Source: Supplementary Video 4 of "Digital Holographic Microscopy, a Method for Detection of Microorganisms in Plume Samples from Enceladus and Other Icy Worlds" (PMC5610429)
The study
The authors test an off-axis digital holographic microscope, which records a thick liquid volume at once and is later refocused numerically, as a label-free way to look for microorganisms in laboratory cultures and Arctic field samples.

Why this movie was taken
It belongs to the tests on englacial ice from White Glacier (Axel Heiberg Island, Canada), thawed, concentrated by filtration (50-fold in the matching figure) and incubated overnight in half-strength 2216 marine broth. No dye is used; illumination is 405 nm. Videos 3 and 4 are cited together for amplitude and phase reconstructions; this one is probably phase, where grey level reports optical phase shift, but the file does not say so. Median subtraction suppresses features that stay unchanged over time. Objects away from the reconstructed plane can appear as rings. Single panel; scale bar 10 µm, field about 130 by 120 µm. The frame interval is not stated for this movie.

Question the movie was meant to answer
What do micrometre-scale objects in the ice sample look like, and how do they behave, after incubation in medium?

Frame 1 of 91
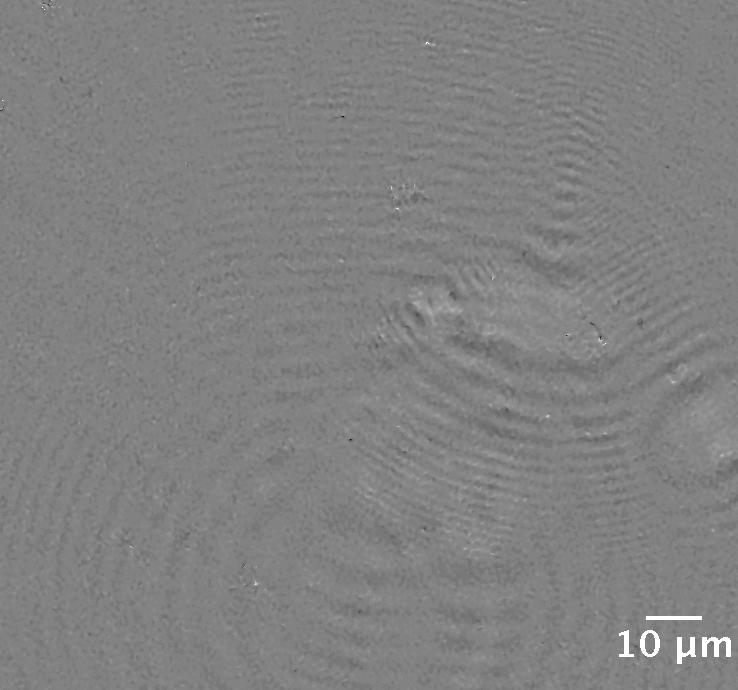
The system is the microbial community of White Glacier ice, thawed, concentrated on a filter and fed overnight with half-strength marine broth. In glacial ice generally, bacteria persist starved in thin liquid veins between crystals or against mineral grains, with metabolism slowed by cold and scarce nutrients; near-surface White Glacier ice in a later study held about 5 × 10⁴ cells per ml, only 0.5% of them staining as live (PMC13184969). The broth's peptides and warmer liquid water could let survivors rebuild proton motive force, make protein, and in flagellated species turn their motors. The experiment asks which micrometre-scale objects are living cells, using their own refractive index in place of a dye. Motion is the strongest clue: a swimmer holds a directed path longer than diffusion allows, whereas mineral grains and dead or non-motile cells only jitter, sink or drift with flow.

At this moment no cell can be identified with confidence. Broad patches tens of micrometres across lie near the centre of the field and at its edge, and between them a fainter, two-lobed disc. All sit among wide curved fringes, so the objects producing them probably lie outside the reconstructed plane and their true size is unknown. They survive median subtraction, which suggests that they move or change during the recording, but drift would do this too. One frame cannot separate swimming from passive transport, nor show that anything has grown.

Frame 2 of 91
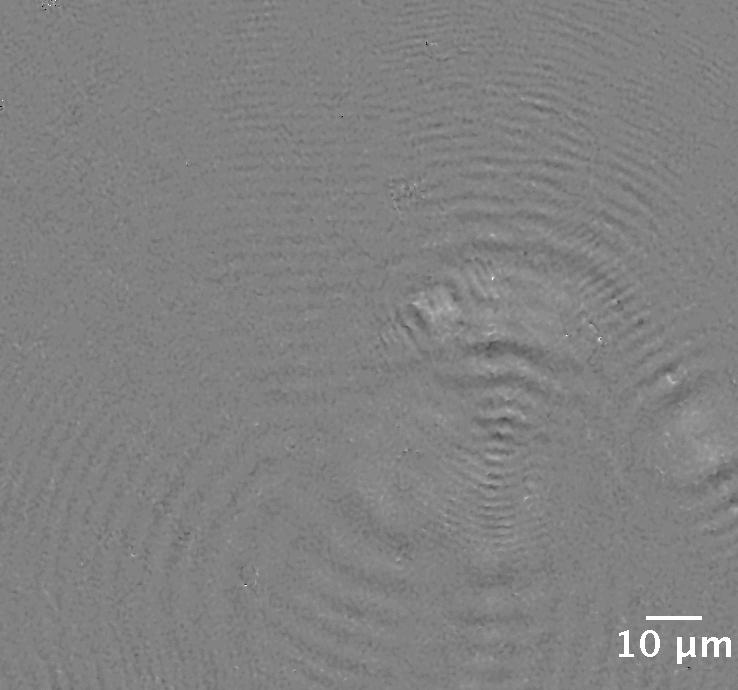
Several objects in the thawed-ice suspension, at different depths, have probably moved in different directions between these frames. The central patch slides about 3 µm away from the edge object, and the edge object moves about 3 µm inward on a similar but more slanted course. The faint two-lobed disc between them shifts about 3 to 5 µm the opposite way, toward the edge object. The bright spot on the central patch's flank stays within 1 µm of its place. The central object also turns or rolls: its fringes, which bowed downward below it, now arch over it, with a short, narrow stack of bands beneath.

Opposed shifts in one step weaken my earlier alternative of uniform drift. Flagellated cells swimming at different depths would fit, but so would flow that differs with depth, with a tumbling mineral grain in it. Because fringes at 405 nm respond to submicrometre path changes, their large rearrangement does not itself measure distance travelled. The tiny specks that hold position show no swimming and may be phase noise. No cell body or long track is resolved yet.

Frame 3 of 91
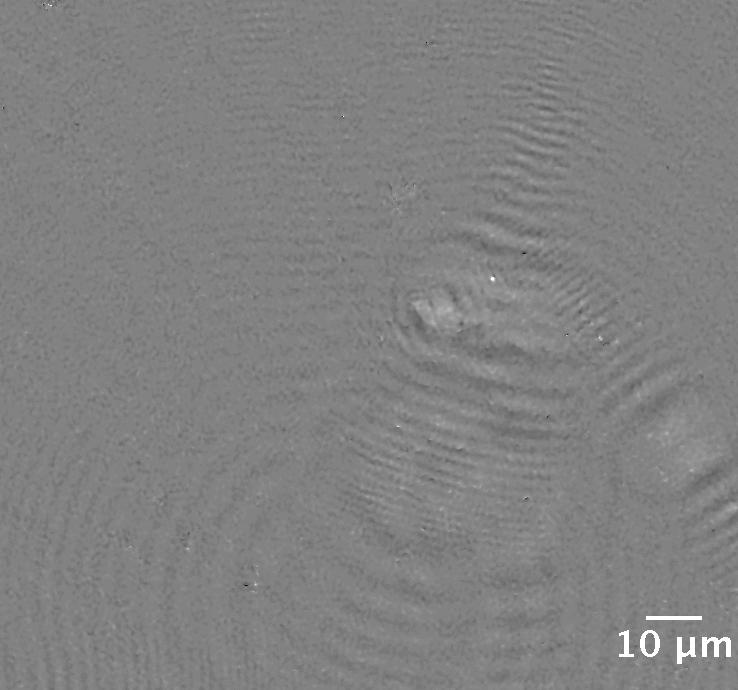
An object at the central patch has probably rolled or turned again while sliding on about 3 µm in the same direction, as a rolling swimmer or an irregular grain in flow would. The fringes have redistributed around it: the narrow stack beneath has given way to broader, slanted bands, while a strong new strip extends from the opposite side. An elongated body scatters light mostly across its long axis, so opposed fans whose direction changes would fit a rod or filament rotating. Two objects interfering at different depths could look similar, and the two-lobed disc is sliding beneath part of this pattern.

A flagellated rod that swims and wobbles could do this, but so could a dead cell or mineral grain tumbling in moving liquid; without the frame interval, the turning rate cannot decide. The bright spot on the flank stays put, arguing against flow sweeping everything along. The edge object takes a second step of about 3.5 µm inward with its pattern almost unchanged, and the two-lobed disc moves a similar distance the opposite way. Neither yet makes a long enough track to prove swimming.

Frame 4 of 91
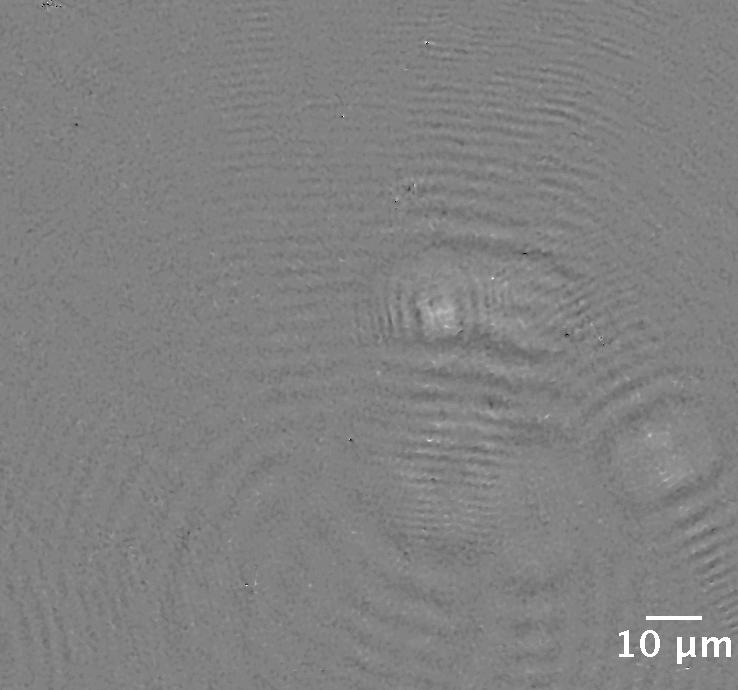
The edge object is now the best candidate for a moving cell, because it has taken a third inward step of about 4 µm on the same heading. Its pattern, a pale patch with slanted bands on two opposite sides, is largely preserved as more of it comes into the field, so it probably keeps its attitude. The bands lie nearly parallel to its path, as expected of a flagellated rod pushed along its own axis. Flow carrying a passive rod could still do this, and three steps make a short track.

The two-lobed disc keeps moving the other way at a similar pace, which fits poorly with uniform flow. The bright spot on the central patch's flank holds its place but gains short bands on two opposite sides. I had used it as a still landmark; it is probably a separate particle turning where it sits, perhaps tethered, so interference between objects may explain some of the central rearrangement.

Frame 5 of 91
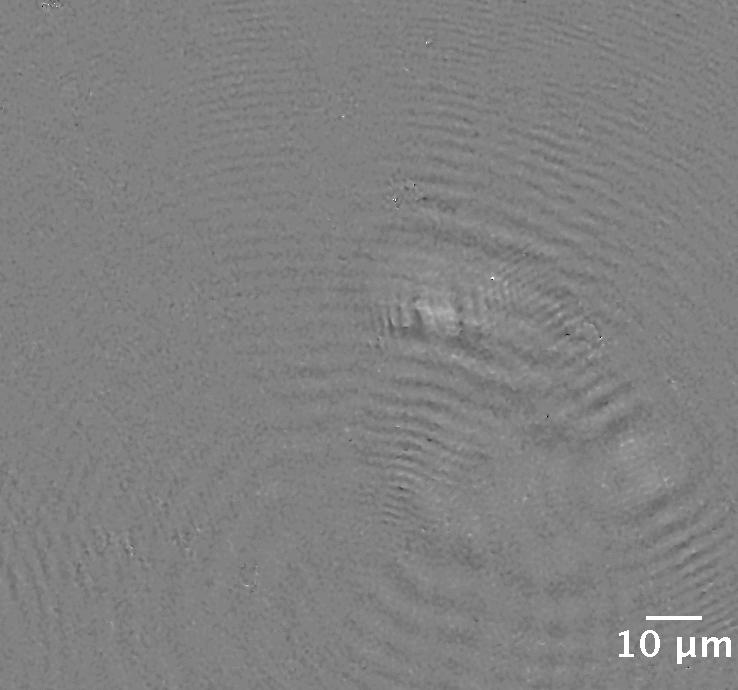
The edge object takes another step of about 4 µm in the same direction, while the bright central spot holds position. Four similar steps favour a swimming cell, whose flagella keep it on course, over diffusion, which has no directional memory. Local flow could still carry a passive particle this way. Its opposed bands keep the same slant, nearly parallel to its path, so it shows no turn.

The two-lobed disc moves about 4 µm toward it from the opposite side, and the two patterns begin to meet. Bodies closing on each other at similar pace need either independent propulsion or opposed flow at different depths.

The central object has probably rolled or turned again as it slides on by about 2 µm, because its level bands now slant and the fan beneath has swung sideways and curved. The bright spot loses much of its surrounding ring without travelling, consistent with a stuck or slowly moving particle overlapped by a neighbour's changing pattern.

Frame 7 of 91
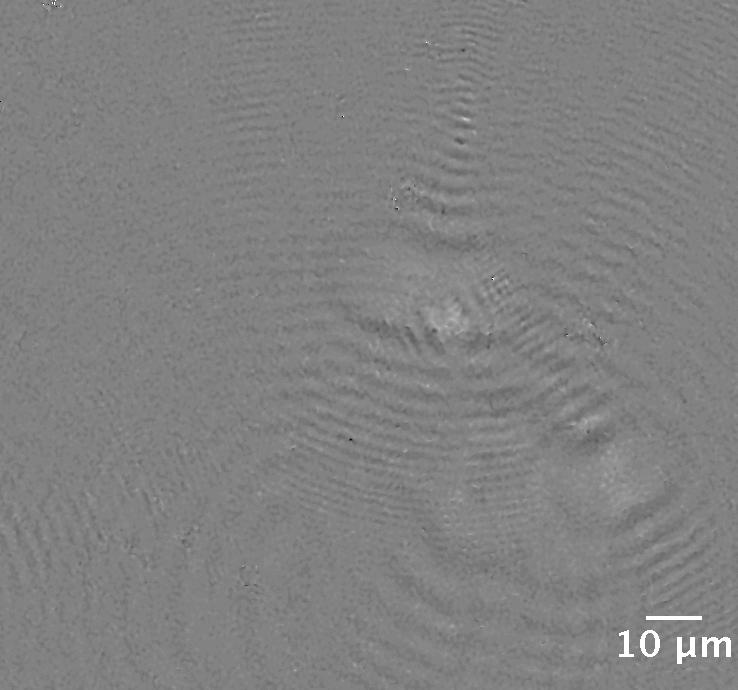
The particle at the bright central spot now behaves like a body turning in the liquid, because the short bands on its two opposite sides have swung together while the spot moved about 2 µm toward the edge object. That weakens my earlier reading of it as stuck, though a cell tethered by one end and driven by its flagellar motor could swing this far. Brownian rotation of a small grain remains possible.

The edge object keeps heading inward by about 4 µm. Frame 6 repeats frame 5, so this is one recorded step and its pace is unchanged. Its opposed bands hold the same slant along its path, so it keeps its orientation, as a steadily swimming rod would. The two-lobed disc has reached it from the other side and overlaps it. A single uniform flow cannot carry the two past each other, but shear between depths could.

The central object slides on about 3 to 4 µm, and its narrow stack of bands has switched from below to above, probably another roll.

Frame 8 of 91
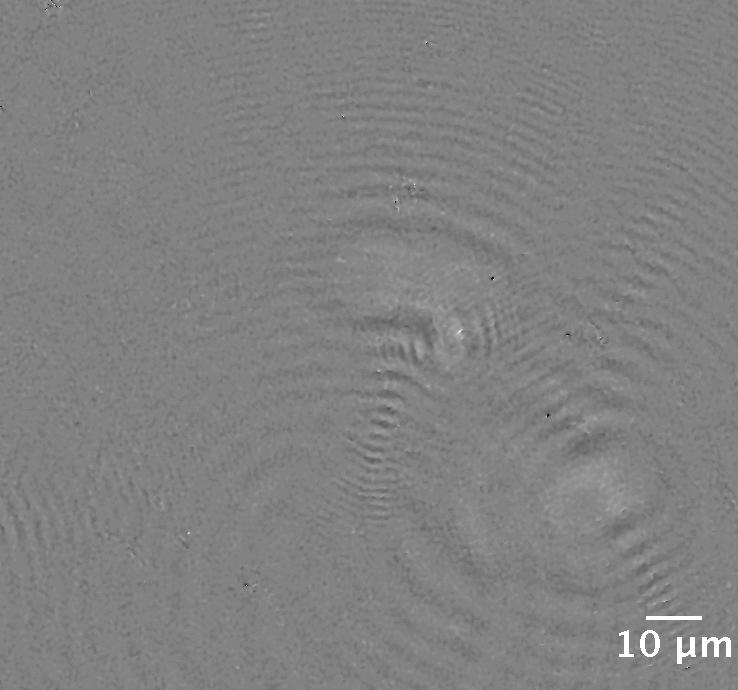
The edge object is still travelling inward, its pale patch lying about 2 to 3 µm further on. The two-lobed disc overlaps it now, so this shorter step may come partly from the mixing of two patterns. Its flanking bands keep the same slant, close to parallel with its path. Sustained direction with a steady attitude fits a flagellated rod pushed along its own axis; a passive rod aligned by sheared liquid remains possible.

The particle at the bright spot moves about 2 to 3 µm toward it, and its side bands swing further in the same sense, nearly level now. Continued turning in one sense argues modestly against Brownian rotation, which reverses at random. Its core is also smaller and sharper, so it has probably approached the reconstructed plane or tilted.

Beside it, the deeper central pattern has flipped, with broad arches above and a narrow stack below, much as in the second frame, while its patch slides on in the same direction. Such recurrence during travel suggests repeated rolling, active or passive, rather than one tumble.

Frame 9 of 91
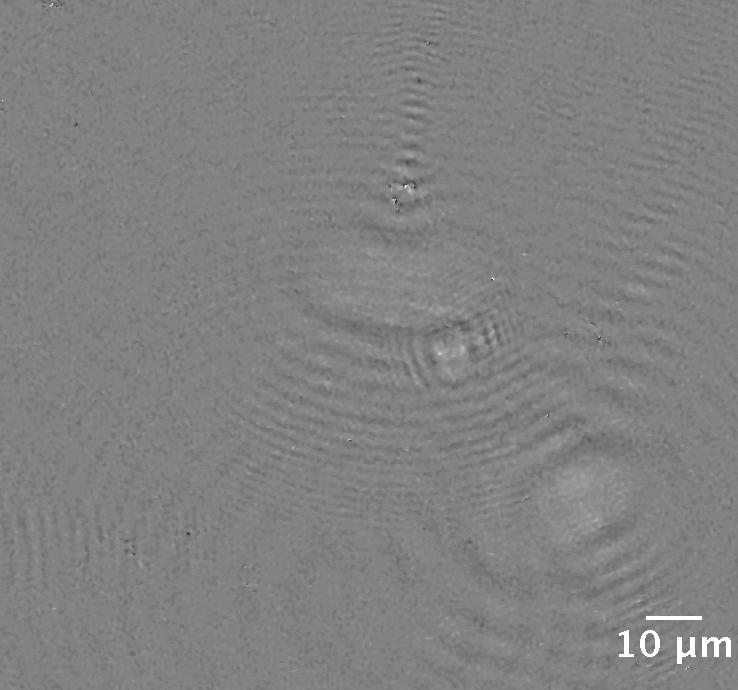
The deeper object at the central patch has flipped again. Its narrow stack of bands now lies above it and its broad arches below, as in frame 7 and opposite to frame 8. This fits a curved body rolling about its long axis, since the concave side would gather scattered light into a narrow stack while the convex side spreads it. A bent or helical swimmer rolls this way when its body counter-rotates against its flagella. A flip at each of these exposures may undersample the roll, and a tumbling curved grain is still possible. The patch keeps sliding on, about 3 µm in this step.

The particle at the bright spot has moved about 4 µm, mostly away from the deeper object, and its sharp core has spread into a wider, lobed patch. The approach to focus I inferred was therefore brief, or partly a change in tilt. The edge object advances about 4 µm on the same heading with its bands still along its path, so it keeps both course and pace while the two-lobed disc passes behind or in front of it. That steadiness suits a swimming rod but does not rule out shear.

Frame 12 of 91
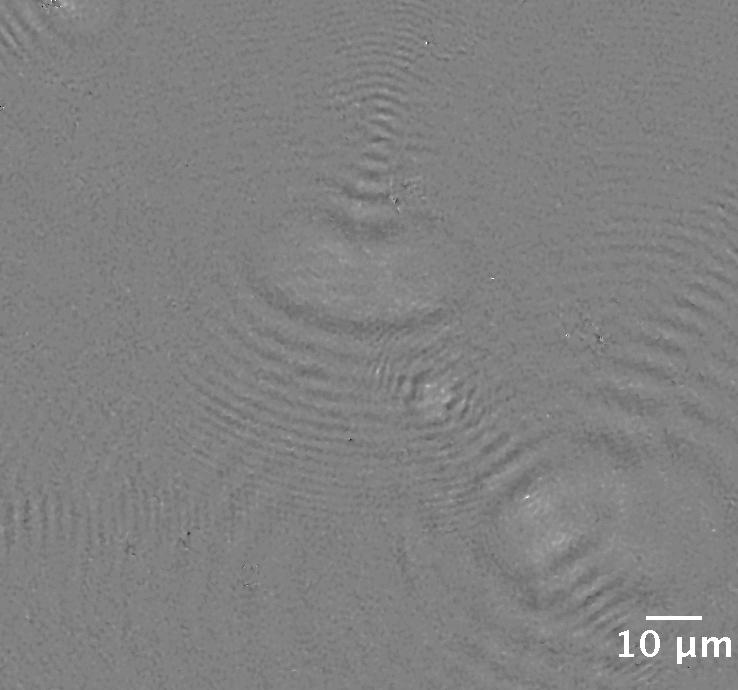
The three bodies keep travelling on separate courses, which makes the central object and the bright spot two independent particles. The spot has gained about 8 µm of separation from the central patch. It moves about 8 µm in two even steps, and its side bands change angle, so it is probably wobbling as it travels. The edge object also covers about 8 µm in two steps, at its usual pace and heading, with its bands along its path. Frame 10 repeats frame 9, so no body paused there. The two-lobed disc now emerges on the edge object's far side, still moving the opposite way. Crossing paths leave little room for a shared drift, though shear between depths remains possible.

The central object flips twice more, once at each new exposure, continuing the strict alternation of frames 7 to 9. A curved body rolling at about half the recording rate, or at a faster rate that aliases to it, would do this. It slides about 7 µm meanwhile, so it is not anchored. Regular rolling with steady travel fits a swimmer better than an irregularly tumbling grain.

A further object appears at the far corner, probably drifting or swimming in.

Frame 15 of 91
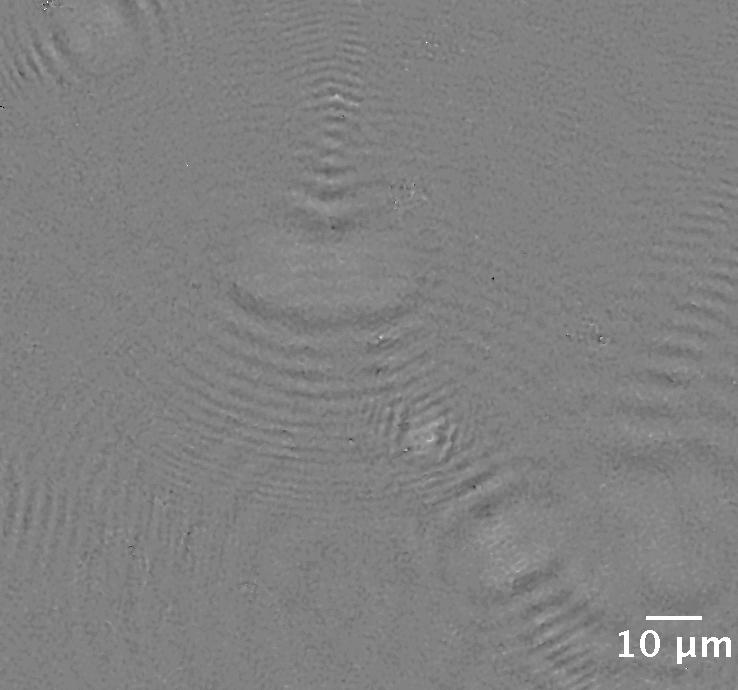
At least four bodies now look like elongated cells swimming. If a rod scatters mostly across its length, as I suggested, the line joining its two fans lies across the body and the stripes within them run along it. The central object's fans stand above and below it while it slides about 6 µm sideways. The edge object covers about 8 to 9 µm parallel to its stripes, which have kept within a few degrees of its path. The spot moves about 7 µm roughly at right angles to the line joining its side bands, and the corner newcomer comes about 5 µm further into view in the same manner. Because these headings differ, flagellar thrust is the likeliest cause, though no flagella are resolved.

The spot's bands turn and then largely return, so my one-way turning was probably wobble. The central object flips and flips back while holding course, which fits a bent body rolling as it swims better than a grain tumbling. The two-lobed disc, clear of the edge object now, is probably another, more defocused body; it is still moving about 3 µm per step the opposite way to the edge object it has just passed.

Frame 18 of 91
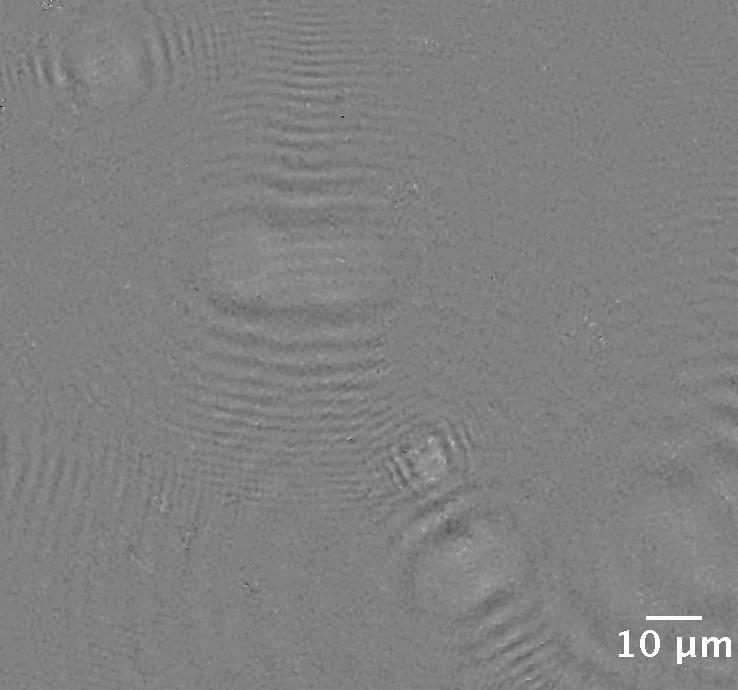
The central body is probably rolling about its long axis as it swims, because its fans of scattered light reverse and then become nearly symmetric. The narrow stack jumps from above to below by frame 16, and by frame 18 similar level bands flank both sides. A bent cell would pass through such a symmetric view when its bend points along the light path, so this supports counter-rotation against the flagella, though a bent grain could roll too. It also breaks the strict one-per-exposure alternation, as a roll slightly off half the recording rate would. The body slides another 5 µm along the same course.

The edge object travels about 6 to 7 µm in two steps, parallel to its stripes, which hold their slant, as a rod pushed along its own axis should. The spot keeps a steady course for about 5 µm while its bands swing to and fro, again like wobble. The corner body comes 6 to 7 µm further in, its bands turning toward level. The broad, defocused disc moves about 6 µm the opposite way to the edge object, which fits poorly with shared drift.

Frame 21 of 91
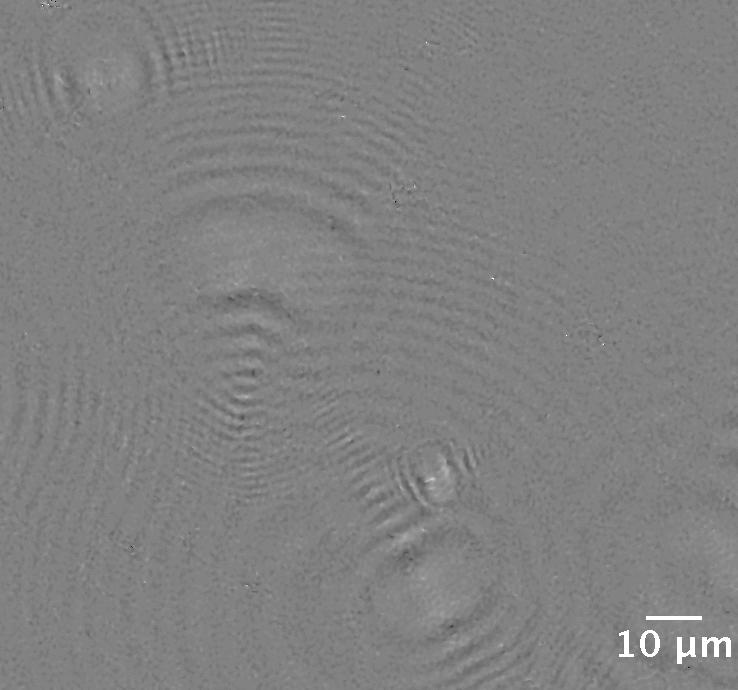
The central body and the edge body are probably both bent cells rolling as they swim. By frame 20 the central one has a narrow, tilted stack above and a broad fan below; by frame 21 these have swapped, and it has slid roughly 6 µm further along its course, though the flip itself may shift its apparent centre. The edge body now shows the same asymmetry for the first time, with a narrow stack toward the centre and wide, curved bands opposite, as it travels about 8 µm in two steps parallel to its stripes.

The bright spot barely advances, then steps about 3 µm while its side bands swing level and back, again like wobble. The corner body also slows, covering only about 2 µm. The broad disc fades toward the field's edge, against the central and edge bodies' travel, arguing against shared flow, though depth-dependent shear remains possible.

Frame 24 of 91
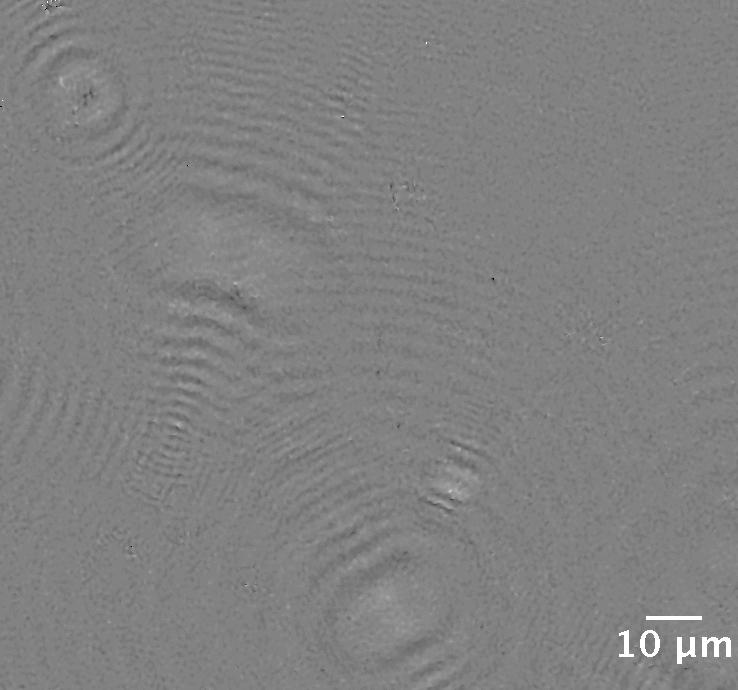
The cells are probably splitting into two behaviours: steady, rolling runs by the central and edge bodies, and large turns by the bright spot and corner body. The edge body covers about 9 µm parallel to its stripes, as a rod pushed along its axis should. Its wide fan of scattered light has changed sides, which supports a bent body rolling. The central body flips by frame 22 and is back by frame 24, sliding about 6 µm further on course.

The spot steps about 3 µm, then halts while its side bands swing roughly 40° in one sense, more than in its recent wobble. In swimming bacteria generally, a pause with a turn can follow brief motor reversal; Brownian rotation remains possible here. The corner body's bands turn some 60° as it moves about 4 to 5 µm, and its disc narrows, so it has probably changed depth or tilt too.

The broad disc is no longer distinguishable, while strengthening arcs at the opposite edge may mark another arrival.

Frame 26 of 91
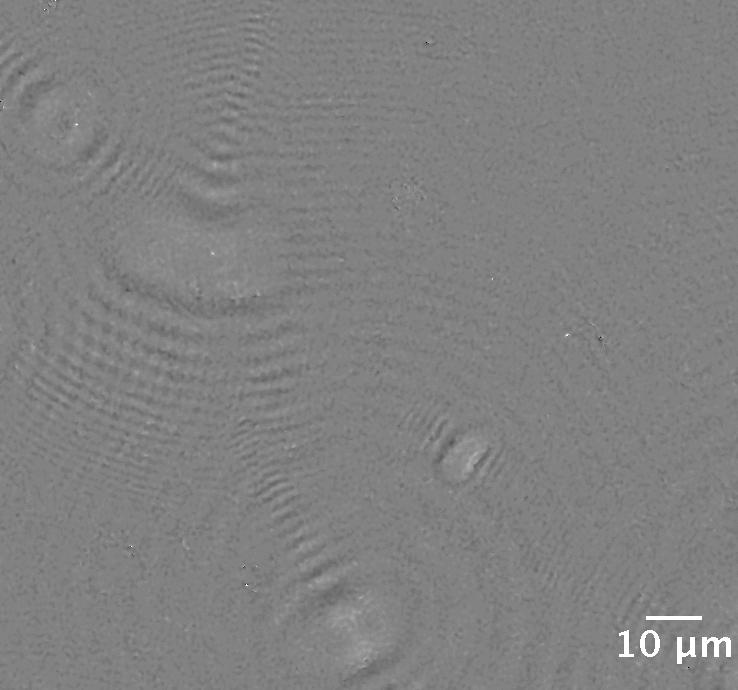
The bright-spot body has probably gone through a true reorientation, then moved off along its new axis. Its side bands first swing back by about 35°, undoing the last turn, while it steps about 2.5 µm back toward where it came from. They then swing about 65° further the same way in one step as it moves about 3.5 µm, ending nearly parallel to its stripes. Such a halt, backward step and abrupt swing weakens Brownian rotation as an explanation. In the marine bacterium Vibrio alginolyticus, the single polar motor reverses, the cell backs up, and the flagellar hook bends as forward swimming resumes, flicking the cell by about 90° on average (PMC4640873). The sequence here resembles that, but no flagellum is visible and one backward step is short evidence.

The edge body runs on about 7 µm along its axis while its wide fan narrows to a tight stack, consistent with a bent cell rolling. The central body shows a clear flip only in the second step and slides about 5 µm on course. The corner body travels about 6 to 7 µm along the axis it took up in its turn; its bands wobble by 20 to 30° around that axis without returning to the old one, so its turn was real. The arcs I suggested as an arrival have brought no new body.

